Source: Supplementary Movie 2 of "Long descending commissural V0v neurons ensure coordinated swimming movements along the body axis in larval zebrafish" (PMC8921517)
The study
MCoD neurons are a late-developing subclass of V0v spinal neurons. They are excitatory, their axons cross the midline and descend far along the opposite side to contact caudal motor neurons, and they are active in slow swimming. The authors kill them with a two-photon laser and test how swimming is affected, using high-speed filming and nerve recordings.

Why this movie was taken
It is the ablated example, to be compared with an intact larva (Movie 1) and a control larva with dorsal V0v neurons ablated (Movie 3). In Tg[evx2-hs:GFP] larvae, 15 MCoD neurons per side (30 in total, muscle segments 5–17) were ablated at 4 days post fertilization; swimming was filmed at 5 days. One larva is seen from its dorsal side, in greyscale, in a single panel; GFP served to find the neurons and is not shown here. Captured at 1000 frames per second; no clock or scale bar is visible in the frames supplied, and the exact time per movie frame is not confirmed.

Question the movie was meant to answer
How do the head, trunk and tail move during a spontaneous swim bout in a larva lacking these MCoD neurons?

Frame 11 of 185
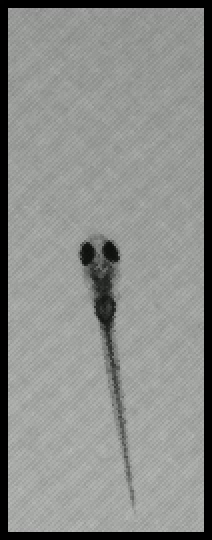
This five-day-old larva swims with a spinal circuit that turns a descending command from the brain into alternating left-right muscle contraction, passed from head to tail. In each segment, motor neurons drive the axial muscle, commissural inhibitory neurons keep the two sides out of phase, and excitatory interneurons supply the drive. Slow swimming normally recruits small, low-threshold motor neurons and slow muscle, and in larvae the bends are concentrated toward the tail. MCoD neurons fit that pattern: they excite motor neurons far caudally on the opposite side. With 30 of them killed, the experiment asks whether the tail still bends with normal strength and timing, and whether the head stays steady while it does. The ablation itself cannot be seen here, because GFP is not shown.

The larva now appears to be in the pause before a bout, with its motor circuit probably quiet. Head, swim bladder region and tail lie almost on one line, with no travelling bend and no strong one-sided contraction. The pigmented eyes mark the head's orientation, and the thin tail gives a baseline for later bends. A single frame cannot exclude the straight moment between two beats, so rest remains an inference.

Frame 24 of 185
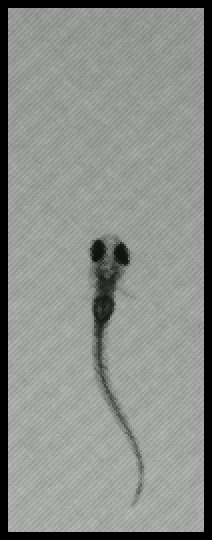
The larva has left its pause and started a bout, so its spinal circuit can still launch left-right bending without the ablated MCoD neurons. The body stayed straight at first, supporting the earlier reading of rest, then took on an S shape: the rostral trunk is now concave toward one side and the caudal tail toward the other. The caudal curve deepens and shifts somewhat tailward, as expected if contraction is passed down alternating sides, although water drag on the thin tail also shapes it.

The head yaws toward the concave side of the rostral trunk, and the pectoral fin on that side swings out. In other larval studies, fin movements accompany slow swimming, so this start is probably in the slow range. Yaw comes from the trunk's own bend plus recoil; the larva has barely advanced. Caudal motor neurons presumably still receive V2a or other excitation, but whether bending is weakened needs the intact larva for comparison.

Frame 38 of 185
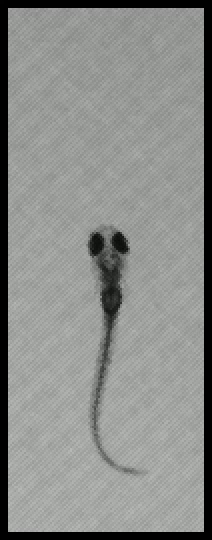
The larva's spinal circuit is carrying one bend down the body, with activity on one side presumably passing from rostral to caudal segments. The curve that began in the rostral trunk deepens and moves into the tail, while the earlier opposite bend runs off the tail tip. The S becomes a single caudal hook, with the tip now almost at right angles to the trunk. Caudal motor neurons therefore probably still receive effective excitation after the ablation, perhaps from V2a or spared neurons, though drag and body elasticity also shape the hook.

As the rostral trunk straightens, the head yaws back, and a slight opposite bend behind the swim bladder suggests the other side is taking over. The pectoral fins alternate too: the extended fin folds in, the opposite fin swings out, then it also folds. This strengthens the slow-swimming interpretation. Forward progress is still small, but the cause cannot be judged from one half-beat.

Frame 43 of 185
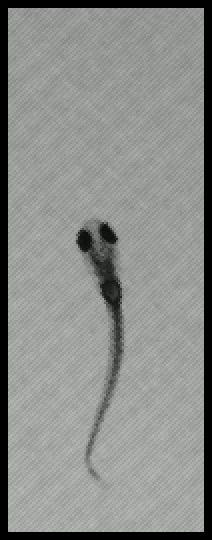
The larva's spinal circuit has handed over to the other side: rostral motor neurons there are presumably firing while the previous wave finishes in the tail. The slight opposite bend behind the swim bladder has grown into a clear curve, and the caudal hook has moved tailward and shrunk to the last part of the tail. The body is an S again, with its bends on opposite sides from the first one. Left-right alternation and head-to-tail progression therefore persist without the ablated cells, probably through commissural inhibition and other excitatory interneurons, though tail recoil and drag help unwind the hook.

The head swings steadily toward the new concave side, so this yaw accompanies active rostral bending. The swim bladder region moves forward by a few percent of body length, probably because the passing wave pushes water backward. Neither pectoral fin clearly swings out this time, so fin alternation no longer adds support for slow swimming. Whether the yaw is abnormal or the thrust weak still needs the intact larva.

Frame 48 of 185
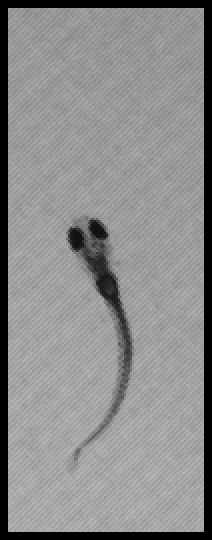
The larva's spinal circuit is passing the new bend tailward, so the side that took over rostrally is presumably now driving mid-body and caudal segments. The curve behind the swim bladder deepens and spreads into the tail, its most convex point moving away from the head. The S becomes a broad C, while the previous hook runs almost off the tip and the tail end sweeps toward the concave side. This mirrors the earlier half-beat, so caudal motor neurons on both sides probably still receive effective excitation after the ablation, although drag and elastic recoil also shape the sweep.

The head yaws a few degrees further, then nearly stops as the trunk just behind the swim bladder lines up with it, suggesting that rostral contraction is easing. Forward progress remains about two percent of body length. A faint projection on the convex side, probably the pectoral fin starting to swing out, may restore the fin alternation that had lapsed.

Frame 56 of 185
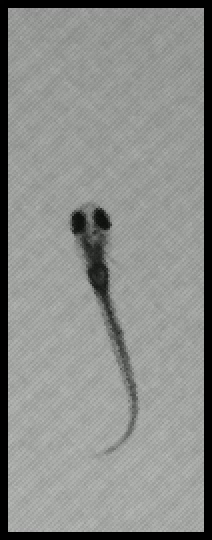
The larva's spinal circuit has carried this bend into the tail and begun switching sides again rostrally, completing the mirror image of the earlier half-beat. The C becomes a caudal hook, its tip curled nearly at right angles to the rostral trunk, while the trunk ahead straightens. Strong caudal curvature thus forms in both directions without the ablated cells, probably supported by V2a or spared neurons, with drag and elasticity adding to the curl.

The head barely turns at first, then yaws back by roughly 15 degrees as a slight opposite bend appears behind the swim bladder, probably marking the start of contraction on the other side. The head and swim bladder region also advance by a few percent of body length, consistent with thrust from the tail sweep.

The faint projection is now clearly a pectoral fin: it extends sideways, then sweeps back as the trunk begins to curve toward its side. Fin movement has resumed, again favouring slow swimming.

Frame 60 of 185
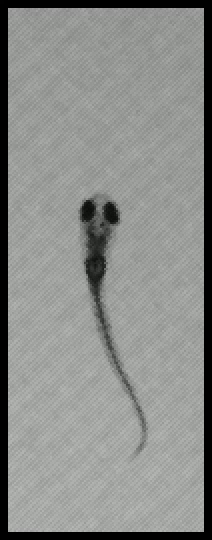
The larva's spinal circuit has completed the switch begun in the last interval: the side that took over rostrally is presumably contracting while the previous wave leaves the tail. The slight bend behind the swim bladder becomes a clear curve, while the caudal hook shrinks toward the tip. The resulting S appears to restore the phase that opened the bout, so a full left-right cycle has run without the ablated MCoD neurons. That cycle took about 36–37 frames; if each frame is 1 ms, it is near 27 Hz, within the 25–35 Hz recorded as slow swimming in younger larvae (PMC6531463). Because it began from rest, its length is only a rough guide to the running tempo.

The head yaws steadily by another 13 degrees or so toward the new concave side, again together with rostral bending. The head and swim bladder region advance by three to four percent of body length, consistent with thrust from the tailward wave. The pectoral fin on the concave side sweeps back and folds against the body, finishing its stroke. Rhythm and alternation thus persist, but weakened thrust or exaggerated yaw cannot be judged without the intact larva.

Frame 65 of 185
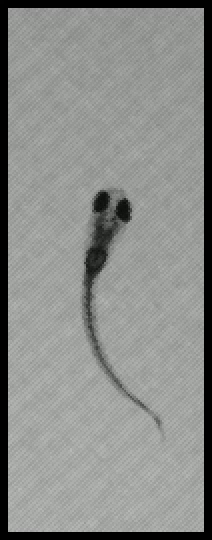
The larva's spinal circuit is passing the second bend on this side tailward, so contraction presumably reaches mid-body and then caudal segments. The curve behind the swim bladder deepens and spreads into a broad C, while the old hook shrinks to a small trailing flick at the tip and the tail end sweeps toward the concave side. This mirrors the stage half a cycle earlier, showing that propagation is repeated on both sides without the ablated cells. The trailing tip probably reflects drag on the flexible tail fin.

The head yaws about 15 degrees more toward the concave side, quickly at first and then slowing, probably as rostral contraction eases. Added to the last two intervals, this half-beat has turned the head by roughly 40 degrees, with recoil from the tail sweep probably contributing. The swim bladder region advances by about three percent of body length. Neither pectoral fin clearly swings out. Whether this yaw is excessive for the thrust produced remains a question for the intact larva.

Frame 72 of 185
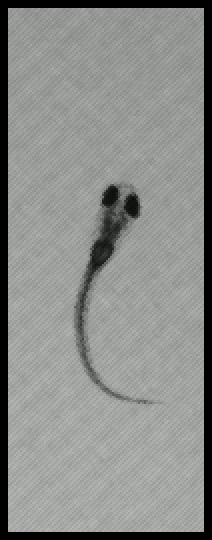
The larva's spinal circuit is passing the second bend on this side into the caudal tail, where contraction on the concave side is presumably still strong while it eases rostrally. The most curved region moves tailward, and the trunk just behind the swim bladder swings into line with the head. The last trace of the previous wave runs off the tip, so the broad C deepens into a hook with its end roughly at right angles to the rostral body. A second large caudal bend on this side, without the ablated cells, suggests that motor neurons there are still repeatedly excited, probably by V2a or spared neurons; drag and elasticity also shape the curl.

The head turns only a few degrees further and reaches its yaw limit, and no opposite bend behind the swim bladder yet shows the next side switch. The larva advances by about three percent of body length, consistent with thrust from the tail sweep. Neither pectoral fin clearly swings out. Whether this bend is weaker than normal needs the intact larva.

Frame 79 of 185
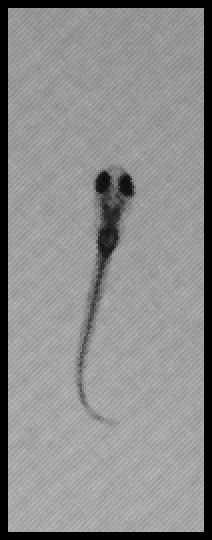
The larva's spinal circuit has begun its next side switch: rostral muscle on the opposite side is probably starting to contract while the previous wave finishes in the tail. The head holds near its yaw limit for about three frames, then turns back by roughly 15 degrees as a slight opposite bend forms just behind the swim bladder. This is the switch that was still missing in the last note. The mid-body straightens and the curve moves into the last part of the tail, where the hook shrinks and its tip swings back toward the body line. Elastic recoil and drag probably help this unwinding, so it need not all be neural.

The larva resembles its state about one cycle earlier, so the rhythm repeats at a broadly similar pace without the ablated cells. The swim bladder region advances by about five percent of body length, consistent with thrust from the tailward wave. Neither pectoral fin clearly swings out, so fin movement adds no fresh support for slow swimming.

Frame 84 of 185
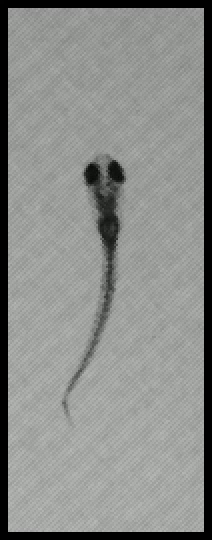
The larva's spinal circuit has completed this side switch: rostral muscle on the newly concave side is presumably contracting, and the bend is already spreading toward mid-body. The slight curve behind the swim bladder becomes a long, clear one, while the old hook shrinks to a short, sharply angled flick at the tail tip. Such a small trailing flick probably owes more to drag on the flexible tail fin than to continuing caudal contraction.

The head yaws steadily by about 12 degrees toward the concave side, again together with the rostral bend, and the swim bladder region advances by four to five percent of body length. Alternation and propagation therefore persist into a second cycle without the ablated cells.

The trunk is closest to the mirror image of its shape about 20 frames earlier, against about 18 for the half-cycle before. That difference is within the precision of matching shapes, so there is no clear change of tempo. Neither pectoral fin clearly swings out.

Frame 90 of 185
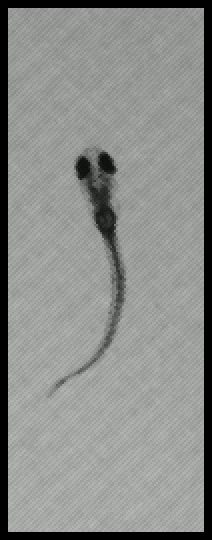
The larva's spinal circuit is passing this bend from the rostral trunk into mid-body and caudal segments, so contraction on the concave side is presumably moving tailward in the second cycle too. The curve deepens into a broad C with its most convex point farther from the swim bladder, while the trailing flick swings through and nearly straightens as drag releases the tip, leaving only a slight counter-curve.

The head yaws about 6 degrees, mostly in the first half of the interval, then stops as the trunk behind the swim bladder lines up with it, suggesting that rostral contraction is easing. The larva advances about three percent of body length.

This shape last appeared about 40 frames ago, against 36–37 for the first cycle, which started from rest. The tail's own turning points have kept coming about 19–21 frames apart, so the rhythm generator seems to be holding its pace rather than slowing. A faint spot beside the swim bladder on the convex side may be the pectoral fin lifting, as at that earlier stage, but it is too weak to be sure.

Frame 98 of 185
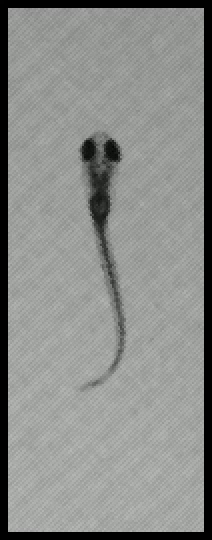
The larva's spinal circuit has carried this bend into the caudal tail and is starting another side switch rostrally. The broad C becomes a hook in the last part of the tail, its tip still close to right angles with the trunk, and the last counter-curve runs off the tip. Caudal motor neurons therefore probably remain well excited in the second cycle without the ablated cells, although drag and elasticity add to the curl.

The head barely turns at first, then yaws back by about 12 degrees, fastest at the end, as a slight opposite bend forms behind the swim bladder. The larva advances about five percent of body length, consistent with thrust from the tail sweep.

This stage follows its mirror image by about 19 frames and its last appearance by about 41, so each side still gets roughly half of a cycle near 40 frames. The possible pectoral fin fades without the clear stroke seen a cycle earlier.

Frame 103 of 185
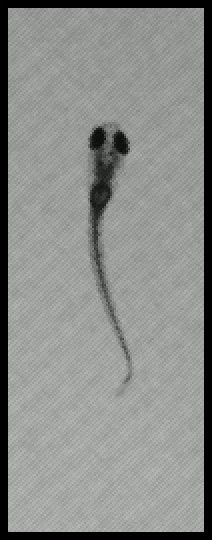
The larva's spinal circuit has finished this side switch: rostral muscle on the newly concave side is presumably contracting and the bend is reaching mid-body, while the old wave leaves the tail. The slight curve behind the swim bladder becomes long and clear, and the caudal hook shrinks to a short flick at the tip, probably kept there largely by drag on the tail fin. The S shape closely mirrors the one half a cycle earlier, so alternation has now lasted about two full cycles without the ablated cells.

The head yaws steadily by roughly 8–10 degrees toward the concave side, again with the rostral bend, and the swim bladder region advances about four percent of body length.

This phase last appeared about 42 frames ago, but other stages have recurred after 37–42 and the tail has reversed about every 19–21 frames. The rhythm therefore looks steady at about 40 frames, near 25 Hz if each frame is 1 ms. Neither pectoral fin clearly swings out.

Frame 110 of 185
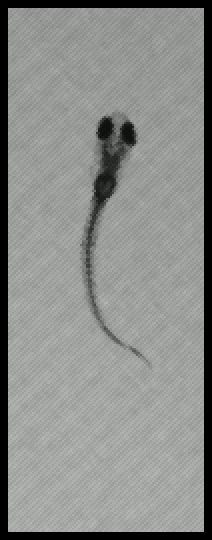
The larva's spinal circuit is passing this bend from the rostral trunk into mid-body and caudal segments, so contraction on the concave side is presumably moving tailward again without the ablated cells. The long curve deepens into a broad C whose most convex part lies farther from the swim bladder, while the trailing flick swings through and leaves only a slight counter-curve near the tip, probably as drag on the tail fin lets go. The shape mirrors the one 20 frames ago, matching half of a roughly 40-frame cycle.

The head yaws only about 3–4 degrees, mostly early, as the trunk behind the swim bladder lines up with it. This half-beat has turned the head by about 24 degrees, against roughly 33 and 44 in the two before. The bend just behind the swim bladder is also shallower than a cycle earlier, so rostral drive may be weakening. The larva still advances by about four percent of body length.

A faint projection appears ahead of the swim bladder on the convex side, as at frame 90, so a small pectoral fin movement becomes more plausible.

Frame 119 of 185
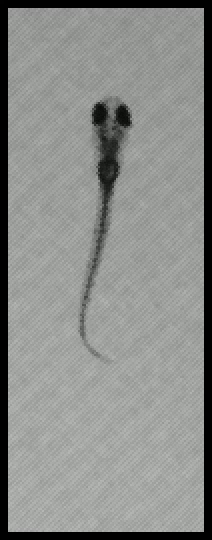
The larva's spinal circuit has carried this bend into the caudal tail and is beginning another side switch rostrally, so the third cycle follows the earlier sequence without the ablated cells. The broad C tightens into a hook whose end reaches nearly a right angle with the trunk, then shrinks toward the tip, as the trunk straightens and a slight opposite bend appears behind the swim bladder. Spared excitation probably still recruits caudal motor neurons well, with drag and recoil helping to shape and unwind the hook.

The head holds for about three frames, then yaws back by 7–8 degrees, less than the roughly 15 and 12 at the two previous switches. This fits weakening rostral drive, though the intervals sample slightly different phases. The larva advances five to six percent of body length, so thrust has not clearly fallen, and the stage recurs after about 40 frames, so neither has tempo.

The faint projection persists, shifts back toward the swim bladder and fades, probably a small pectoral fin stroke.

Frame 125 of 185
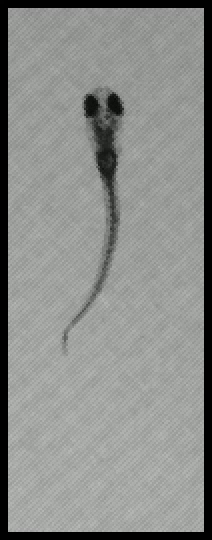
The larva's spinal circuit has completed another side switch, about two and a half cycles after the S that opened the bout: rostral muscle on the newly concave side is presumably contracting, and the bend is already reaching mid-body. The slight curve behind the swim bladder grows into a long, clear one, while the caudal hook shrinks to a short flick at the tip, probably held there mainly by drag on the tail fin. Its closest earlier match lies about 35–41 frames back, depending on whether the trunk or the tail tip is compared, so tempo and left-right alternation still hold without the ablated cells.

The head yaws steadily toward the concave side, but only by about 7–8 degrees, against roughly 12 and 9 at the two preceding equivalent stages. This modestly supports weakening rostral drive, although slightly different sampling could contribute. The swim bladder region still advances by three to four percent of body length, so thrust has not clearly collapsed. Neither pectoral fin clearly swings out.

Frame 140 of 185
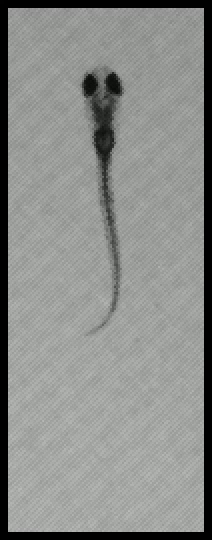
The larva's spinal circuit has passed this bend into the caudal tail and is starting another side switch rostrally. The trailing flick runs off the tip as the curve deepens into a broad C, then a hook whose end lies nearly at right angles to the trunk before it relaxes, while a faint opposite bend appears behind the swim bladder. The mid-body and tail reach their turning points about 37–38 frames after the same ones in the previous cycle, so the tempo still holds without the ablated cells.

The head yaws 2–3 degrees further, holds, then turns back by only about 4 degrees. This half-beat turned the head by roughly 19 degrees, against about 24, 33 and 44 earlier, which strengthens the case for fading rostral bending. The caudal hook remains large, so the decline looks greater rostrally, probably as descending drive wanes late in the bout; reduced recoil could contribute. The larva advances between seven and eight percent of body length over this longer interval, slightly slower per frame than before. Neither pectoral fin clearly swings out.

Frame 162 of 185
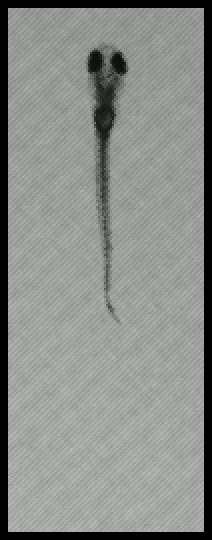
The larva's spinal circuit is winding the bout down: it completes one more side switch, but the new wave is weak and no successor is clearly visible. The old hook shrinks to a flick and runs off the tip while a shallow curve passes tailward on the opposite side. It bends the tail end only about 45 degrees, against nearly right angles before, then shrinks to a short flick behind an almost straight trunk. Another rostral bend was due by now at the roughly 40-frame tempo, so its absence suggests that descending drive has nearly ended.

Earlier, the decline looked mainly rostral; it now includes the caudal tail. Lost MCoD excitation could contribute, but the intact larva's bout also fades through shrinking tail bends into a straight glide, so the fading itself is no sign of the ablation.

The head yaws only about 5–6 degrees, mostly early, then nearly holds. The larva advances about eight percent of body length, slowing toward the end, increasingly by gliding as thrust falls. Neither pectoral fin clearly swings out.

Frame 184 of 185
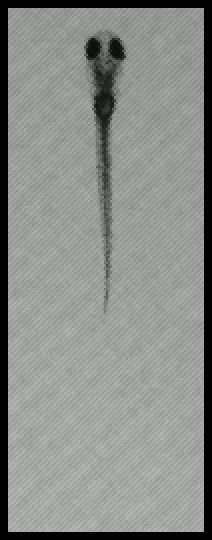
The larva's spinal circuit has almost stopped driving the axial muscle, and the bout ends in a glide. The trailing flick unwinds, then a very shallow bend to the opposite side passes through the caudal tail and flattens, leaving the body nearly straight, as before the bout. I said no successor wave was visible; this faint one may be it, from a last weak burst of motor neuron firing, or only elastic recoil and drag on the flexible tail. With no clear rostral bend ahead of it and almost no head yaw, passive recoil looks quite plausible. The intact larva ends with a similar faint reversal, so it need not reflect the ablation.

The larva advances only about five percent of body length, against eight over the same number of frames before, so it is coasting mainly on momentum. Neither pectoral fin clearly swings out.

Across the bout, rhythm, left-right alternation and head-to-tail propagation persisted without the 30 targeted MCoD neurons. Beside the intact and dorsal-V0v-ablated examples, the larva swung its head about three times as far at most (44 degrees against 15–16) and bent its rostral trunk more, yet travelled farther, about 0.75 against 0.5 of a body length. Thrust was therefore not visibly lost in this bout, though one bout each cannot establish a difference.

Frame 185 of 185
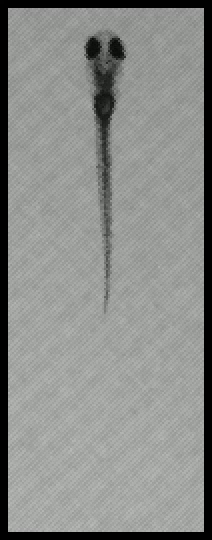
The larva does not visibly change over this single frame: head, swim bladder region and tail keep the same nearly straight line, with no new rostral bend, head yaw or pectoral fin stroke. Its axial motor circuit is therefore probably still quiet, or too weakly active to bend the body. One frame is too short to show whether it has stopped. At the recent gliding rate it would advance only about 0.2 percent of body length, too little to resolve here, so slow coasting and rest look the same.

The movie thus ends with the bout over or nearly so, and with no sign of another beginning. Straightness alone cannot prove that motor neurons are silent, which would need nerve recordings, and a single bout cannot show whether losing the MCoD neurons changed how swimming stops.

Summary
In the larval spinal cord, motor neurons drive axial muscle, commissural inhibition keeps the two sides alternating, and excitatory interneurons supply drive; known work places MCoD neurons among the sources for caudal motor neurons in slow swimming. This larva, with 30 of them targeted, is nearly straight at frame 11 and bending by frame 24. Bends then arise behind the swim bladder, pass tailward and form large caudal hooks on alternating sides (frames 38, 56, 72, 98, 119). A full cycle takes about 39–40 frames throughout, without clear slowing; at an assumed 1 ms per frame that is 25–26 Hz. Head yaw per half-beat falls from about 44 to 19 degrees by frame 140, while caudal hooks remain large. The last clear wave is weak (frames 140–162), and the larva glides nearly straight by frames 184–185, having advanced about three-quarters of a body length. Spared neurons, perhaps V2a, probably sustain the rhythm.

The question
The movie shows clearly how this larva moves, and the intact and dorsal-V0v-ablated examples show what stands out. The head yaws toward each new rostral bend, strongly early (frames 56–72) and less later (frames 125–140); its largest swing is about 44 degrees, against 15–16 in the two comparison larvae. The rostral trunk also bends over a wider range (about 47 degrees against 30 in each). The trunk alternates sides, forming S shapes (frames 43, 60, 84, 103) and C shapes (frames 48, 65, 90, 110). The tail receives each bend and curls nearly at right angles to the trunk until late in the bout; bending within the caudal tail spans about 90 degrees in all three larvae. The cycle is longer, about 39–40 frames against about 34. The larva nevertheless travels farther, about 0.75 against 0.50 and 0.54 of a body length, and its peak speed is not lower. So rhythm, alternation and propagation persist without the targeted cells; in this bout the head and rostral trunk swing too far, while caudal bending and thrust are not visibly weak. With one chosen bout per condition, individual or bout-to-bout differences could account for any of this.

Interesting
First, the exaggerated movement is rostral, although MCoD neurons target caudal motor neurons. Losing their descending drive may shift the balance of bending toward the head, or this larva may simply have made a more vigorous bout. Yaw then declines from frame 60 to 140 while tempo holds and caudal hooks shrink little, so rostral bend strength may be set partly separately from rhythm, or recoil may fall late in the bout. I am confident of the difference in these three bouts and unsure of its cause. Segment-by-segment curvature tracking across many bouts, with paired rostral and caudal nerve recordings, would test this.

Second, the pectoral fins alternate early (frames 24–38), as they do in the intact larva, and one strokes around frame 56; later there are only faint projections on the convex side, whereas the intact larva still shows fin strokes around its frames 72 and 110. In other larvae each fin swings out as the tail bends to the opposite side during slow swimming (PMC3281131). Fin and axial circuits may uncouple as the bout proceeds, or faster flow may press the fins flat. Confidence is low to moderate because the fins are barely resolved. Higher-magnification filming with fin motor nerve recordings would help.

Third, a very shallow wave crosses the caudal tail between frames 162 and 184 without a clear rostral bend or head yaw. It may be passive recoil or a last weak motor burst; similar faint reversals end the two comparison bouts, so it is probably an ordinary ending. I favour recoil, with low confidence; caudal muscle recordings during free swimming or a mechanical body model could separate them.

